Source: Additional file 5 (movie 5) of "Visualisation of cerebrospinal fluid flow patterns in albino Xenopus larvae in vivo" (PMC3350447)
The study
The authors inject small polystyrene beads into the brain ventricles of living, anaesthetised albino Xenopus laevis larvae, whose brain is translucent, and film the beads through the tissue to follow the cerebrospinal fluid (CSF) in the different ventricles.

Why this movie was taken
It is part of the basic description of stage 47-49 larvae, one region per movie. This one shows the lateral ventricles of a stage 48 larva, viewed from the dorsal side by light microscopy. The lateral ventricles are paired, left and right, and lie anterior to the third ventricle. Beads coated with BSA were injected into the fourth ventricle and serve as tracers of the fluid; there is no fluorescent label. The small dark blue dots are probably the blue-dyed 5.8 µm beads (the caption does not give the bead type). It is a single panel with no printed labels, clock or scale bar. The frame interval is not stated, and the orientation is not marked.

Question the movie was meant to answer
Do the beads move within the lateral ventricles, and if so, along what paths and in which directions on each side?

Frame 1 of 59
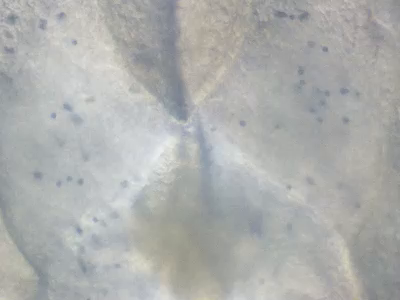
The paired lateral ventricles of this stage 48 brain are fluid-filled cavities inside the two telencephalic hemispheres, lying either side of the midline and continuous with the third ventricle behind them. Their walls are neuroepithelial or ependymal cells, and in Xenopus and other vertebrates motile cilia on such cells sweep CSF along the surface, while secretion, the heartbeat and body movement can add bulk or pulsatile flow. At this scale, cilia-driven flow would be expected to give steady, directed paths along the walls, pulsation a back-and-forth shuttle, and diffusion only a slight jitter for beads this large.

The beads are passive tracers, so their paths will test which of these dominates on each side. Beads injected into the fourth ventricle are already present in both hemispheres, scattered on either side of the midline, so the ventricles are connected and open to particles; whether CSF flow or the injection itself carried them this far cannot be told here. Sharp and blurred beads lie together, which places them at several depths, and a few sit in small groups that may be clumped or stuck to the wall. One frame cannot separate drifting beads from attached ones. Orientation is unmarked, but the medial walls taper to a narrow waist and then part like a wedge around broader midline tissue, as the hemispheres do in front of the third ventricle in the study's other dorsal views, so the tapering end is probably anterior.

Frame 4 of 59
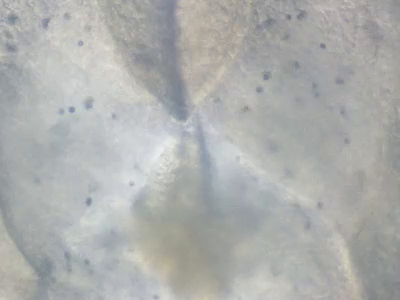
CSF is carrying beads through both lateral ventricles, so diffusion alone does not explain their transport. The ventricle walls hold still while neighbouring beads travel by different amounts, so this is fluid motion rather than a shift of the whole brain.

On one side, a loose row of beads level with the broad midline tissue drifts together toward the opposite end of the hemisphere, so these beads are suspended, not stuck. In the other hemisphere, beads near where the two ventricles meet move toward the midline, whereas a group farther laterally barely moves at first, suggesting faster flow medially and a slower zone laterally.

The early steps show no reversal, which fits steady, probably cilia-driven flow, but they are too few to exclude pulsation or residual flow from the injection. The last step is a break in the recording rather than an acceleration: beads that had hardly moved all shift at once, most others cannot be matched, and the tissue stays in place, so a stretch of time is missing. A closed circulation is not yet shown.

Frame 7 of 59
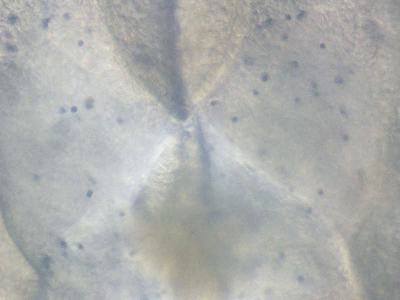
CSF is now flowing in opposite directions within each hemisphere, in mirror-image patterns that suggest a circulation on each side of the midline. Medial beads move toward the narrow waist where the midline tissues meet, then away from it along the broader, out-of-focus midline tissue. In both hemispheres, beads farther lateral beyond the waist travel the other way, back toward its level. No bead completes a loop or visibly crosses the midline, so the closed path is inferred, and the two streams could lie at different depths.

Each tracked stream keeps its direction with no reversal, which weakens pulsation as the main driver and fits cilia on the ventricle walls, although cilia are not visible here. Medial beads outpace most lateral ones. Several beads beside the tapering midline tissue, on the far side of the waist, stay fixed, so they are probably stuck or in nearly still fluid.

The smooth paths now partly answer frame 4's doubt about a closed circulation.

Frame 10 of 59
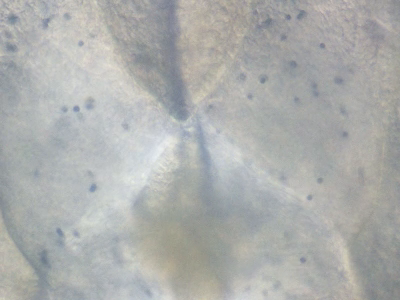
The CSF keeps circulating on both sides, and the return stream now bends inward, which strengthens the case for a loop in each hemisphere. In one hemisphere, several beads beside the broad midline tissue travel back toward the level of the waist, and the most medial also veers toward the midline. In the other, a bead beyond the waist likewise angles medially. Nearer the waist, beads on both sides still move inward and away along that tissue. No single bead completes the circuit.

The circulation is probably three-dimensional: some medial beads blur as they advance while some returning beads sharpen, although the walls keep their focus. Which stream is deeper cannot be told.

Frame 7's contrast of fast medial and slow lateral flow was too broad, because some returning beads now match the fast medial ones, while beads level with the waist farther laterally creep. The directions persist without reversal, as expected from ciliated walls, but no cilia are resolved.

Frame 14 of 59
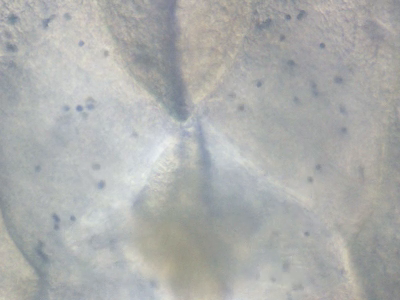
CSF keeps circulating in both hemispheres, with a steep speed gradient beside the medial wall. Beside the tapering midline tissue, beads close to the wall run toward the waist, a neighbour farther out moves less than half as far, and more lateral beads creep or stay put. This gradient suggests cilia on that wall help drive the flow, though depth differences could contribute and no cilia are resolved. The wall stream is not the fastest, however: in the same hemisphere, return beads beside the broad midline tissue cover more ground, up to nearly twice as much, so driving is not confined to the tapering wall. A bead newly visible beside this tissue in the opposite hemisphere also drifts toward the waist, mirroring the pattern.

Beyond the waist, returning beads still travel back toward its level, some also bending medially. One bead passes the waist, reaches the dark midline line and fades, while a returning bead veers inward and blurs out. The streams therefore approach the same medial region from both sides, so fluid there probably turns into another depth, or partly leaves through an opening toward the third ventricle; neither route is visible. Frame 10's simple loop may thus be incomplete. No tracked stream reverses.

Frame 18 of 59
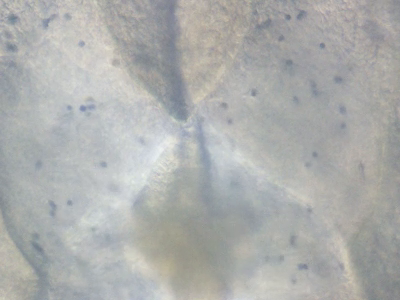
CSF is now returning along a curved path, and its speed changes on the way. In the hemisphere with the clearest return stream, beads beside the broad midline tissue first drift slightly laterally as they head back, and new beads arrive behind them. Farther along, a pair advances about half as far and leans medially, and beads level with the waist hardly move. The fluid probably slows where the cavity widens or lies away from driving cilia, although some of the stationary beads may be stuck.

In the opposite hemisphere, the lateral beads also return, while two more medial neighbours both veer toward the midline but separate: one nears the waist level and sharpens, the other heads slightly away and blurs. This suggests layered flow at different depths, so a single flat loop is too simple.

On both sides, beads beside the tapering midline tissue still converge on the waist. No clear reversal appears, which again favours steady ciliary driving over pulsation, though the beating itself is unresolved.

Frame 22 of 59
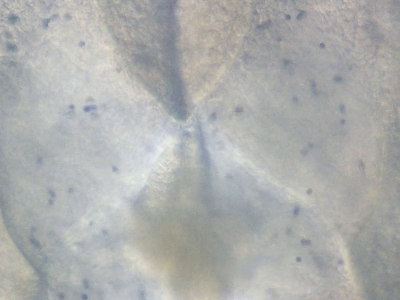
CSF keeps circulating on both sides, and the return stream again slows as it nears the waist, supporting frame 18's reading. In the hemisphere with the clearest return stream, beads beside the broad midline tissue advance farthest, veering slightly laterally. The leading bead beyond them covers less ground, and the pair farther ahead moves about half as far as that, leaning medially and blurring. A bead by the outer wall barely shifts, so it is either partly attached or in slow fluid.

The opposite return stream runs the same way but more slowly, with new beads arriving behind it. One bead medial to it heads toward the midline and slightly away from the waist, as expected where flow turns.

Near the tapering tissue of the first hemisphere, two beads converge on the waist while a third passes it and fades. A faint bead overlying the broad midline tissue instead creeps back toward the waist, so frame 7's outward medial stream probably occupies only some depths. No tracked bead reverses, which still favours ciliary driving, though the cilia are not visible.

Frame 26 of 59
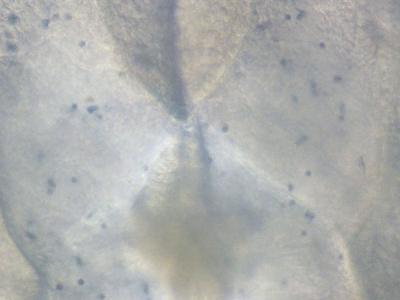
CSF in the hemisphere with the clearest return stream is feeding its medial outflow while the return stream keeps approaching the waist. One bead leaves the tapering tissue, crosses the waist level and stays sharp, while a second bead travels away from the waist along the midline furrow and comes into better focus. Frame 14's fading beads therefore do not all leave the ventricle; some probably just change depth. A third bead blurs and creeps at the waist, as expected if layers move at different speeds.

The return beads beside the broad midline tissue move furthest, the leading ones somewhat less, the pair ahead about a third as far, and those level with the waist barely at all. This repeats frame 18's slowing and suggests a standing flow pattern.

The opposite hemisphere mirrors this more slowly. One of its beads, which earlier moved toward the waist and then bent inward, now swings medially and away beyond it. A single bead has thus rounded most of the turn, so the link from return stream to medial flow no longer rests only on different beads. No tracked stream reverses, which still favours ciliary driving, though no bead closes a loop.

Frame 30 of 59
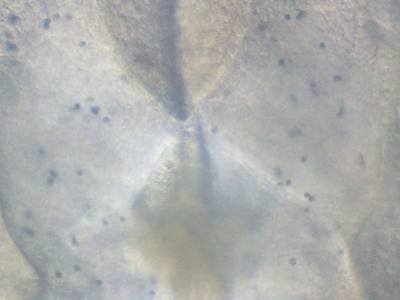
CSF in the hemisphere opposite the clearest return stream also has a fast medial outflow. One bead there leaves the waist region and runs steadily along the edge of the broad midline tissue, covering several times the distance of the return beads lateral to it. A neighbour just lateral creeps the other way, so the fluid is sheared between opposing streams, possibly at different depths. Frame 22's description of this hemisphere as slower therefore applies to its return stream, not its outflow.

In the first hemisphere, return beads again drift laterally, then medially, as they approach the waist. The leading ones move less, and two veer inward and blur while others behind sharpen, as expected if the fluid changes depth while turning. The bead that crossed the waist is now carried toward the midline, but the bead in the furrow is lost, so its route is unknown.

The persistent directions still fit ciliary driving along the medial walls, though cilia remain unresolved and no complete loop is seen.

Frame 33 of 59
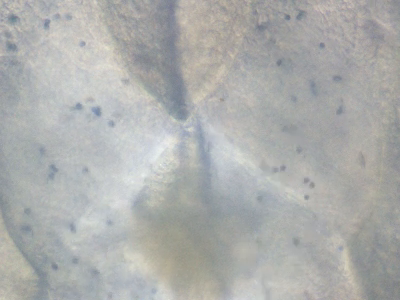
CSF is recruiting beads into the medial outflow from both directions. In the hemisphere with the clearest return stream, the bead just past the waist is carried onto the midline furrow, blurring as it goes, while another approaches the waist along the tapering wall. The return stream keeps heading back, fastest farthest from the waist. The leading pairs lean medially, and a blurred bead beside them moves mostly inward and fades, probably turning into another depth.

A new bead emerges over the edge of the broad midline tissue and drifts slightly toward the waist. It supports frame 22's view that return flow overlies this tissue at some depths.

In the opposite hemisphere, the fast outflow bead is lost at that tissue's edge. Its neighbour, which was creeping toward the waist, now drifts medially, so it may be in a turning zone between streams rather than in steady counterflow. The unchanged overall directions still fit ciliary driving, but no bead closes a loop.

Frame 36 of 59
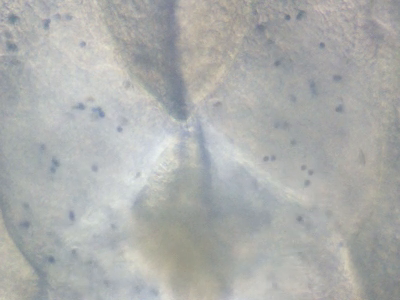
CSF in the hemisphere opposite the clearest return stream now shows every phase of a turning circulation at once. Lateral beads return toward the waist, a bead nearer the midline travels almost straight medially, and one close to the waist moves inward and slightly away. A new bead then sharpens beside the broad midline tissue and heads away, along the edge the earlier outflow bead used. This recurring route supports a standing vortex-like flow. Just lateral to that edge, the bead that had crept toward the waist and then drifted medially now turns away as well, so one bead curls around a small eddy there.

In that hemisphere, the lateral cluster near the waist level, which seemed fixed, creeps toward the waist and has done so smoothly, so its beads are suspended in slow fluid at the outer side of the turn. Beads that left it earlier quicken as they near the midline.

Across the midline, return beads again slow as they approach the waist, and the leading ones turn clearly inward. The bead over the broad midline tissue keeps drifting toward the waist but fades, while the furrow bead is lost, leaving its exit unresolved. No stream reverses, still consistent with unseen cilia driving the flow.

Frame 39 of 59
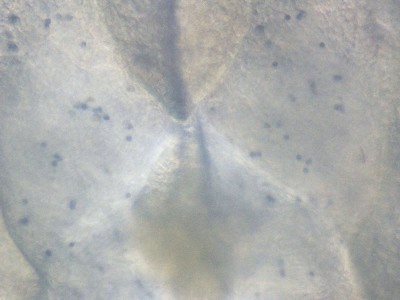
CSF keeps following the same routes, as expected of a standing circulation. In the hemisphere opposite the clearest return stream, the outflow bead runs on steadily along the edge of the broad midline tissue, covering about twice the distance of the fastest lateral return bead. One bead in the turning zone moves almost straight medially and fades, probably changing depth. Two beads nearer the waist, which came from the slow lateral cluster, move medially and away together, as if drawn toward that outflow, while the cluster behind them creeps the same way. The bead curling around the small eddy keeps moving away from the waist, overlapping another, blurred bead, so its identity becomes less certain.

Across the midline, return beads, joined by new arrivals, still head toward the waist. The pair ahead of them has turned mostly inward, and beads closer to the waist level also drift medially, so this flow turns across a broad zone. A bead sharpening over the broad midline tissue moves toward the waist, strengthening frame 22's layered return flow.

No stream reverses, consistent with ciliary driving, but no cilia are resolved and no single bead completes a loop.

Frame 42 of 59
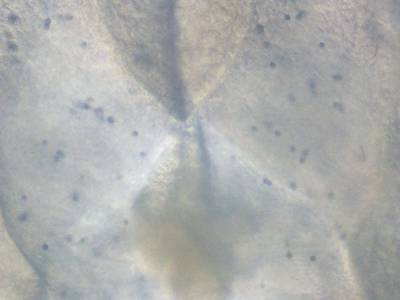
CSF in the hemisphere with the clearest return stream turns inward across a broad front, and it seems to speed up at the inner side of that turn. Several beads beyond the waist shift medially together. Of the pair that had turned earlier, one bead fades from view and the other, probably the trailing one, takes longer steps toward the midline as it blurs. This refines frame 18: the flow slows where the return stream bends, but can quicken again as it feeds the midline, perhaps at another depth.

The bead over the broad midline tissue now resolves as a close doublet, moving toward the waist about as far as the fastest lateral beads, so that layer is a substantial return path.

In the opposite hemisphere, the outflow bead runs on along the tissue edge. The two turning beads separate as the one farther from the waist pulls ahead and blurs, suggesting shear, and the leading bead of the slow lateral cluster creeps medially behind them. Directions persist, still consistent with unseen ciliary driving.

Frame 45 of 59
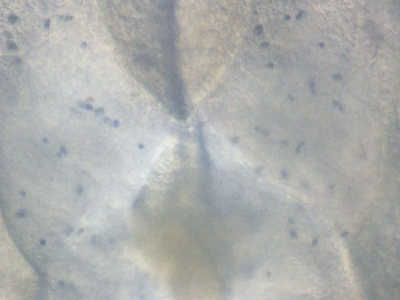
CSF in the hemisphere with the clearest return stream is now carrying successive beads through its turn into the outflow. The bead just beyond the waist moves medially and away from it, covering about as much ground as the fastest return bead and taking its longest step last. It follows the direction of a bead ahead that fades near the furrow. Its lateral neighbours shift inward and blur, while those farther out still head toward the waist. Frame 18's slowing therefore probably marks a bend between two moving streams, not stagnant fluid.

The return flow itself is sheared: two beads over the broad midline tissue move farthest, the next lateral one somewhat less, and one by the outer wall very little, unless it is partly attached. That argues against strong driving by the outer wall, at least at this depth.

In the opposite hemisphere, the remaining turning bead runs steadily medially and away, and the slow cluster's leading bead follows more slowly; the earlier outflow bead is lost. A blurred bead in the small eddy beside the broad tissue, probably the one that curled around earlier, now drifts laterally, as expected on the far side of a closed eddy. Directions persist, consistent with unseen medial cilia.

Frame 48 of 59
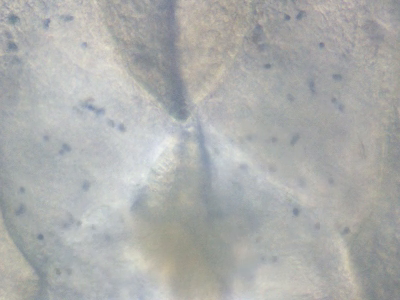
CSF in the hemisphere with the clearest return stream is now supplying its outflow along a continuous turning front. The innermost turning bead travels medially and away from the waist toward the furrow, blurring as it goes and covering about as much ground as the fast return bead over the broad midline tissue. Beads lateral to it move almost straight inward, and those farther out still creep toward the waist. This graded change of direction strengthens the turning-loop reading.

The doublet comes apart as it enters the turn: one bead swings from heading toward the waist to almost straight medially, while its partner lags and fades, so the two now lie in different layers. More beads become visible behind them, one clearly moving toward the waist, showing that the layer is still supplied.

In the opposite hemisphere, the turning bead fades near the tissue edge. The two leading beads of the slow cluster move medially while the rest barely shifts, as expected if speed rises toward the midline. In the small eddy, the blurred bead moves laterally and back toward the waist. The unchanged directions still fit ciliary driving, but the cilia are unseen.

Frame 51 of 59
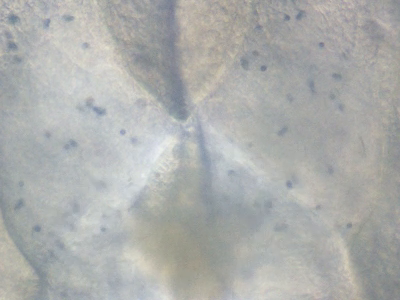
CSF near the tapering medial wall again outpaces the fluid just lateral to it in the hemisphere with the clearest return stream. A blurred pair beside the tapering tissue runs along that wall toward the waist, covering several times the distance of a sharp bead just lateral to it, while beads farther out stay put. This repeats frame 14's gradient and suggests driving near that wall, although the two may lie at different depths.

The doublet's front bead completes its change of direction, moving medially and away before it is lost, so one bead links return flow to outflow. Another return bead follows it medially and blurs, while beads behind advance toward the waist. Beyond the waist, one bead moves inward and slightly away while its lateral neighbour moves inward and slightly toward the waist, so the turn still spans a broad front.

In the opposite hemisphere, the two beads ahead of the slow cluster move medially and away together, while a blurred bead nearer the midline drifts laterally, so a counterflow runs at another depth. The small-eddy bead sharpens and heads slowly toward the waist again. If it is the same bead throughout, which its earlier overlap leaves uncertain, it has closed a loop. Cilia remain unresolved.

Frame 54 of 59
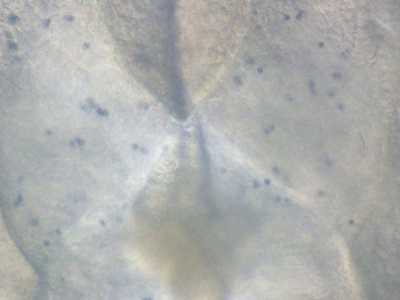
CSF over the broad midline tissue, in the hemisphere with the clearest return stream, now shows return flow entering its turn. Several beads advance toward the waist, two sharpening as they approach, so the layer is still supplied and changes depth. Ahead of them, a slower bead that had been moving toward the waist covers much less ground and swings almost straight medially, so this layer also slows and bends near the midline.

Just beyond the waist, a bead pair moves straight inward, while a blurred bead beside the tapering wall again outruns its sharp lateral neighbour, consistent with medial driving.

In the opposite hemisphere, the two beads ahead of the slow cluster move medially and away; the trailing one gains on its blurring leader, suggesting shear between depths. Nearer the midline, blurred beads instead drift laterally, as expected if a counterflow runs at another depth. Lateral beads and the small-eddy bead still move toward the waist.

Many moving beads on both sides take their longest step last without changing course. Slow and fast beads lengthen together, in opposing streams and both hemispheres, so missing frames are a likelier cause than a pulse superimposed on steady, probably ciliary, flow.

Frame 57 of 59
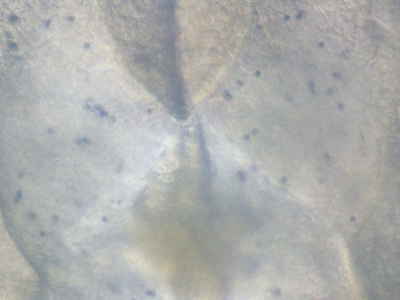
CSF over the broad midline tissue, in the hemisphere with the clearest return stream, again links return flow to the turn. The slow bead that had headed toward the waist and then inward now moves medially and slightly away, fading at the furrow. This bead thus spans most of the turn, more slowly than those lateral to it. Beyond the waist, the pair also swings medially and away, its leader pulling ahead.

Beside the tapering wall, a blurred bead sharpens and overtakes its sharp lateral neighbour, covering several times its distance. Sharing focus makes depth a weaker explanation for that gradient and strengthens the case for medial driving, presumably by unseen cilia.

In the opposite hemisphere, return beads keep creeping toward the waist, and the pair from the slow cluster blurs and is lost as another bead moves ahead of the cluster. Several beads near the medial edge drift laterally, one of them close to the waist. They pass the medially moving pair in the opposite direction, so CSF there probably flows inward at one depth and outward at another.

The longest step is again last on both sides, so uneven frame timing looks likelier than a pulse.

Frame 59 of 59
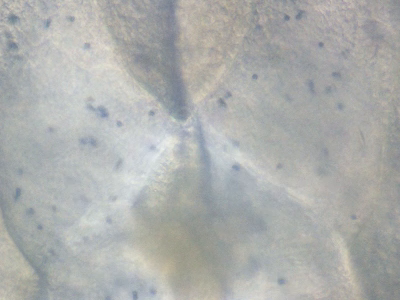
CSF keeps running the same circuit to the end of the movie, feeding the waist from one direction and the medial outflow from the other. In the hemisphere with the clearest return stream, two beads beside the tapering wall approach the waist, the trailing one gaining on its leader while a more lateral bead moves far less. The wall probably helps drive this stream, though speed also varies within it. Return beads still head toward the waist. Beyond it, the turning pair keeps moving medially and away, its leader fading.

Opposite, the bead ahead of the slow cluster sharpens as it moves medially and away; the cluster also creeps medially, while return beads still drift toward the waist. The small-eddy bead bends medially again, as if beginning a second lap, and beads near the medial edge still drift laterally, so the circulation there is layered.

Steps roughly double in both opposing streams, which suggests uneven frame timing rather than a pulse. The movie thus supports sustained, mirror-image, layered circulation, probably ciliary. Cilia are not shown. Single beads round most of the turn, and one apparently closes a small loop, although overlap with another bead leaves its identity uncertain.

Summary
The paired lateral ventricles hold CSF that circulates in mirror-image patterns, with the beads as passive tracers. Beads occupy both hemispheres from frame 1 and drift from the first steps. The recording is cut between frames 3 and 4. Opposing streams appear by frame 7: medial CSF runs along the tapering midline tissue to the waist, then away along the broad midline tissue, while more lateral CSF returns toward the waist. The return stream slows and bends inward (frames 10-22), quickens again on the inner side of the turn, and feeds the outflow across a broad front (frames 42-50). Beads near the tapering wall outrun lateral neighbours (frames 14, 51, 57), but return beads beside the broad midline tissue are as fast or faster, and fluid by the outer wall is slow. Beads sharpen and fade while the walls hold focus, and in one hemisphere some beads drift laterally past medially moving ones (frames 47-59), so flow spans several depths. No main stream reverses through frame 59, which fits steady ciliary driving better than pulsation, although cilia are not resolved. In other Xenopus work, the lateral ventricle walls carry dense monociliated cells and removing the heart did not change CSF flow (PMC7731788). Steps are even in frames 5-48; later long and short steps are shared by all streams, probably from missing frames. The absolute interval is unknown, so I give no speeds.

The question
Largely answered. Movement within both ventricles is clear, as are the main directions: on each side, toward the waist along the tapering tissue, away along the broad midline tissue, and back toward the waist more laterally (frames 7, 18, 36, 39, 59). The two sides therefore circulate in opposite rotational senses. Single beads followed frame by frame round most of the turn on both sides (for example frames 4-25 in one hemisphere, 39-50 in the other). One bead apparently closes a small loop beside the broad midline tissue (frames 20-59), but it overlaps another blurred bead around frames 38-41; no bead traces the large circuit. Orientation is unmarked; comparison with the study's other dorsal views suggests the tapering end is anterior, in which case CSF runs posteriorly along the midline and anteriorly on the lateral side. Neither exchange between sides nor exit to the third ventricle is shown.

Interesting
1. Flow is steeply graded beside the tapering medial wall (frames 14, 51, 57), yet the return stream beside the broad midline tissue is at least as fast, and the outer wall is slow. Driving cilia may therefore sit in more than one medial region rather than along the whole lining. Moderate confidence in the gradients, low in their cause. Test with high-speed ciliary imaging, acetylated tubulin staining and cilia-defective larvae, recording heartbeat separately.

2. Return flow overlies the broad midline tissue, beads change focus as they turn, and a small eddy and lateral counterflow lie beside the outflow (frames 20-59). The circulation may be a three-dimensional roll that mixes CSF between depths. Moderate confidence in layering; its geometry is unknown. Test with light-sheet tracking of fluorescent beads.

3. A bead cluster that at first seems fixed creeps smoothly from frame 4 onward, and its leading beads speed up as they near the midline (frames 22-59). It probably marks slow fluid at the outer side of the turn, not particles released from the wall, so slow zones can hold suspended material for long periods before passing it on. High confidence in the creep, low in any function. Test with longer recordings and beads of different sizes and coatings.

